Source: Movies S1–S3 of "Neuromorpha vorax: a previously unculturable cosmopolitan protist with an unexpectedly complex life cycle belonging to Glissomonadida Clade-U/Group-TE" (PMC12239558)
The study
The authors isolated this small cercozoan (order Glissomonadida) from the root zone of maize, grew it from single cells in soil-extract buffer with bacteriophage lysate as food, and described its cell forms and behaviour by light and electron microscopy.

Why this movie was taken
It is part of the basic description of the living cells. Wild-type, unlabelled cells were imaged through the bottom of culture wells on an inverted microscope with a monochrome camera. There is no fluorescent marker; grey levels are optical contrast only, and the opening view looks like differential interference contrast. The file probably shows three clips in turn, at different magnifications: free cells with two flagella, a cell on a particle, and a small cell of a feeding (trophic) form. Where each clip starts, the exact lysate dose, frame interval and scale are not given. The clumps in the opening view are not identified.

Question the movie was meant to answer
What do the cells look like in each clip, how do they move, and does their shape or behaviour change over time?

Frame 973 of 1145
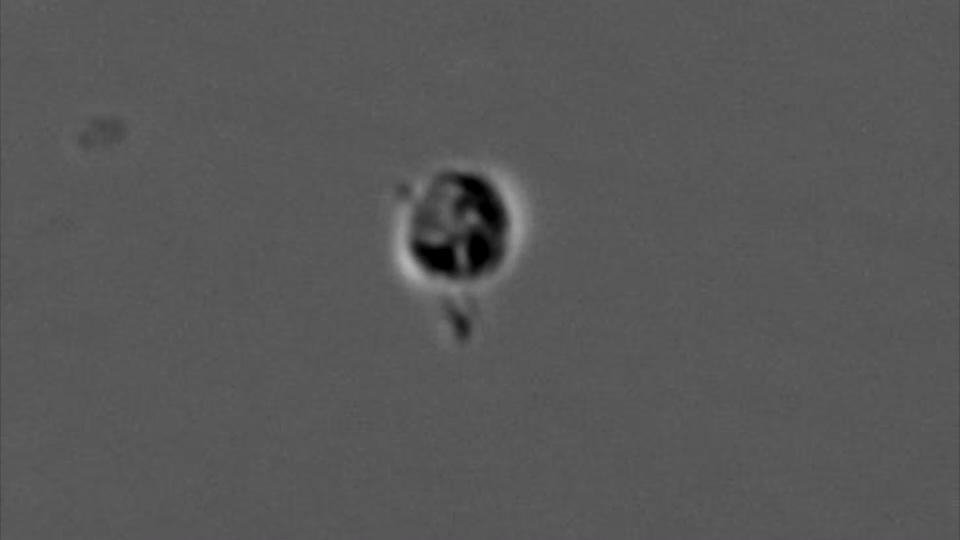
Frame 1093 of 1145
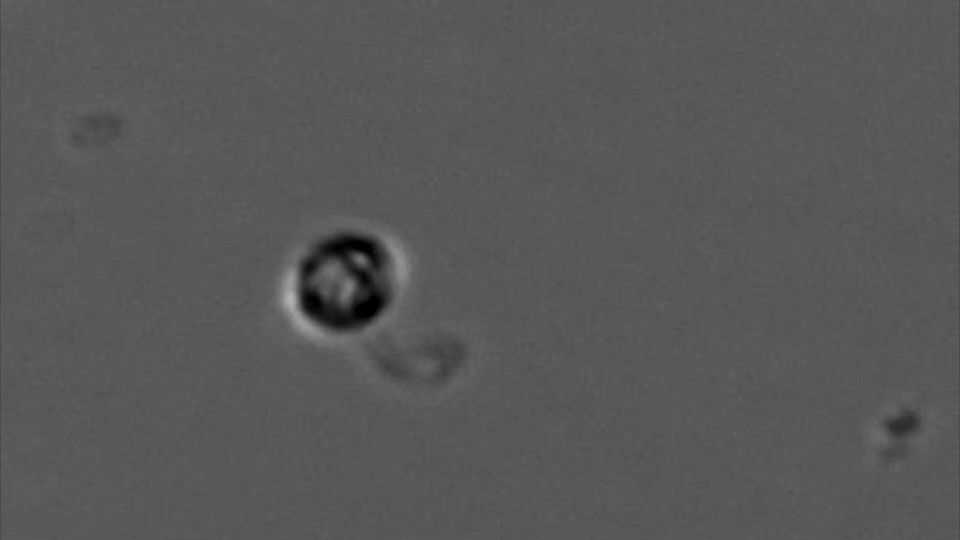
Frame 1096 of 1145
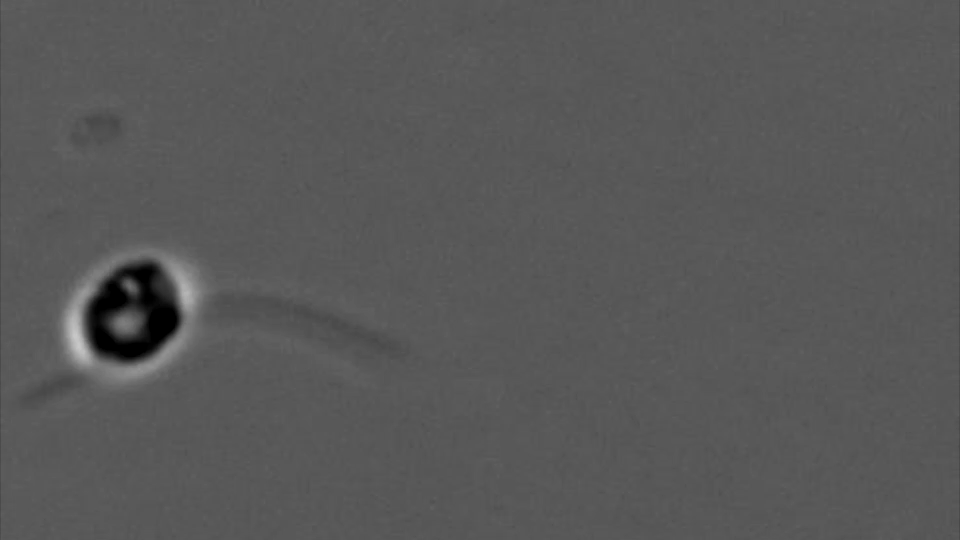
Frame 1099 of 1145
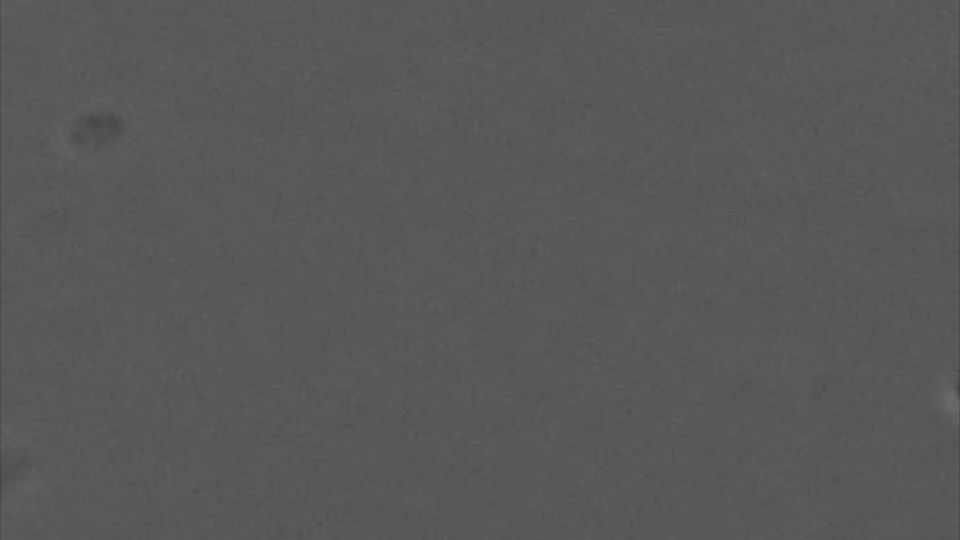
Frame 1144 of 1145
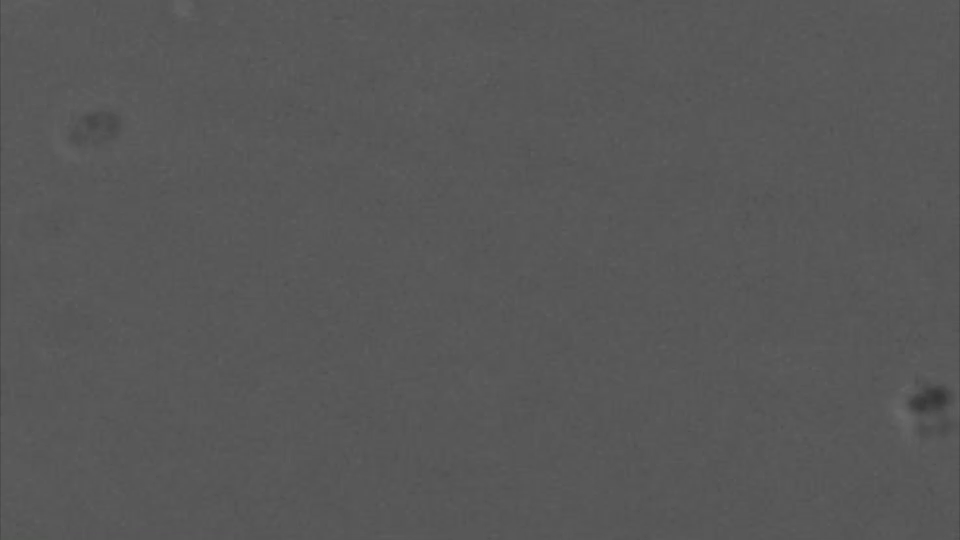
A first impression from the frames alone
The long flagellum is deployed as a ready-made hairpin that opens out, rather than growing from the cell surface. Seen: the blunt knob becomes a hook (about 1013). A closed loop with two parallel strands and a bend about one body diameter from the cell is then visible (1046, 1078, 1093). By 1096 a single gently curved filament about two body diameters long replaces the loop, roughly the length of the two strands together. Inference: a full-length flagellum was stored folded against or under the cell during the trophic stage and is released by unfolding. That would allow a fast return to motility without rebuilding an axoneme. The hairpin lasts many frames at 100x, so something must hold the fold, such as tip adhesion to the cell or floor, or a membrane link between the strands. The background does not describe this.

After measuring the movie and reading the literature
Flagellum opens out before its loops appear
In the one feeding cell filmed turning back into a swimmer, a filament pushes out slowly for about 17 minutes and is fully extended before the clear hairpin loops appear, so those loops are bends of an already open flagellum; whether it was newly grown or had been stored is not shown.

Whether the flagellum is grown or stored cannot be tested here: there is one cell, no axoneme label and no section of a bare round cell. What can be tested is the order of shapes.

A round feeding cell of Neuromorpha vorax draws in its filopodia, stays bare, then regains flagella and leaves. The first reader saw knob, hook, hairpin, open curve, and proposed that a finished flagellum was stored folded and then unfolded.

The shapes are real but the order is not. Distinct images are 10 s apart. A knob moves outward from about 4 to 73 pixels over roughly 17 minutes (r=0.96). Two strands meeting at a dark point show that the filament is bent by 977-1009. Between 1009 and 1021, 48 seconds, traced length goes from about 107 to 204 pixels. In 3 of 3 distinct images at 1025-1029 it is one open curve of 2.1-2.2 body diameters, close to the twice-body-length trailing flagellum the paper gives for gliders. The clear hairpins begin 64 seconds later and alternate with hooks, an S-curve and finally an open curve. Nine later traces are shorter, 117-171 pixels; I attribute this to foreshortening, halo and tracing failure, but that makes the constant length a judgement.

Loops are not special to conversion: a crawler in the second clip that already has long flagella makes similar ones. I first thought tethering to the floor explained them. Re-tested on all usable images, it holds only late: at 1067-1095 the distal spot moved less than the body in 11 of 11 steps (scatter ratio 0.19). At 1039-1065 it fails, 4 of 10 steps and ratio 1.52, although loops are present then. Late adhesion is therefore possible, read by eye, and not a general cause. Blur also broadens the filament.

Part of the original idea survives. The near doubling in 48 seconds is too quick for assembly, so some length was hidden just beforehand: under the cell, in the halo or out of focus. Storage through the feeding stage does not follow, since slow emergence fits growth and the authors describe flagellar retraction.

The paper names the conversion but not how flagella return. The SEM images of Fig S2 could not be viewed. Retraction and regrowth are known in choanoflagellates (PMC7895527); in Naegleria, folded-in axonemes are destroyed (PMC11772885). No testable repeat was found in the two other movies. What is left is a mostly ordinary, single-cell description: the flagellum is bent while emerging and open before its later loops.

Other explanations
B (about 25%): a flagellum kept folded through the trophic stage slides out. For: V shapes with two strands at 977-1009; visible length from about 107 to 204 px in 48 s, about 6 um/min on the inferred scale, too fast for tip assembly, so some length already existed. Against: no filament outside the body at 661-731; slow extension of about 0.2 um/min; authors say crawlers retract flagella on becoming trophozoites. The jump requires only hidden length just before release. Forming 204-229 px in 19-27 min would need about 0.4-0.6 um/min, not excluded (inference; no rate known for this species).
C (about 5%): the early knob (741-950) is a late pseudopod, with the flagellum following at the same site. Not excluded; continuous position argues against.
D (about 5%): loops are only exposure blur. 1045 shows two separate strands, against; blur contributes at 1057-1065 and 1097.

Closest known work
Nearest, opened in passages: PMC7895527, choanoflagellates retract the flagellum when confined and regrow it near the same site on release; same kind of reversal, different lineage and trigger. Left as new here: the shape and timing of flagellar return in one cell of one glissomonad.
PMC12239558 (source, opened): conversion and flagellar retraction named, emergence not described. PMC11772885 (passages): Naegleria flagella fold onto the cell, fuse, and axonemes are severed and degraded; opposite direction, no reuse. PMC4819266 (passages): Naegleria basal bodies form about 10 min before flagella emerge. PMC11169674 (passages): Chlamydomonas regrows flagella in about 1.5 h and its flagella adhere to glass. PMC11822879 (passages; Orciraptor): nothing on re-emergence in passages seen. PMC10719364 (not opened, abstract only): axonemes coiled around the nucleus in Plasmodium male gametocytes.

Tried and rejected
Tethering as the general cause of the loops: rejected after the re-test failed before 1067; kept only for 1067-1095. The earlier 0.32 ratio was withdrawn because six images had been left out. Automatic spot picking failed in several frames. Automatic tracing failed on closed loops 1077, 1087, 1091, so no growth slope after 1021. S4 as a repeat: recording gap. Stripes in the body near 681 as a wrapped axoneme: not separable from granules. Searches found no paper on glissomonad flagellar re-emergence.

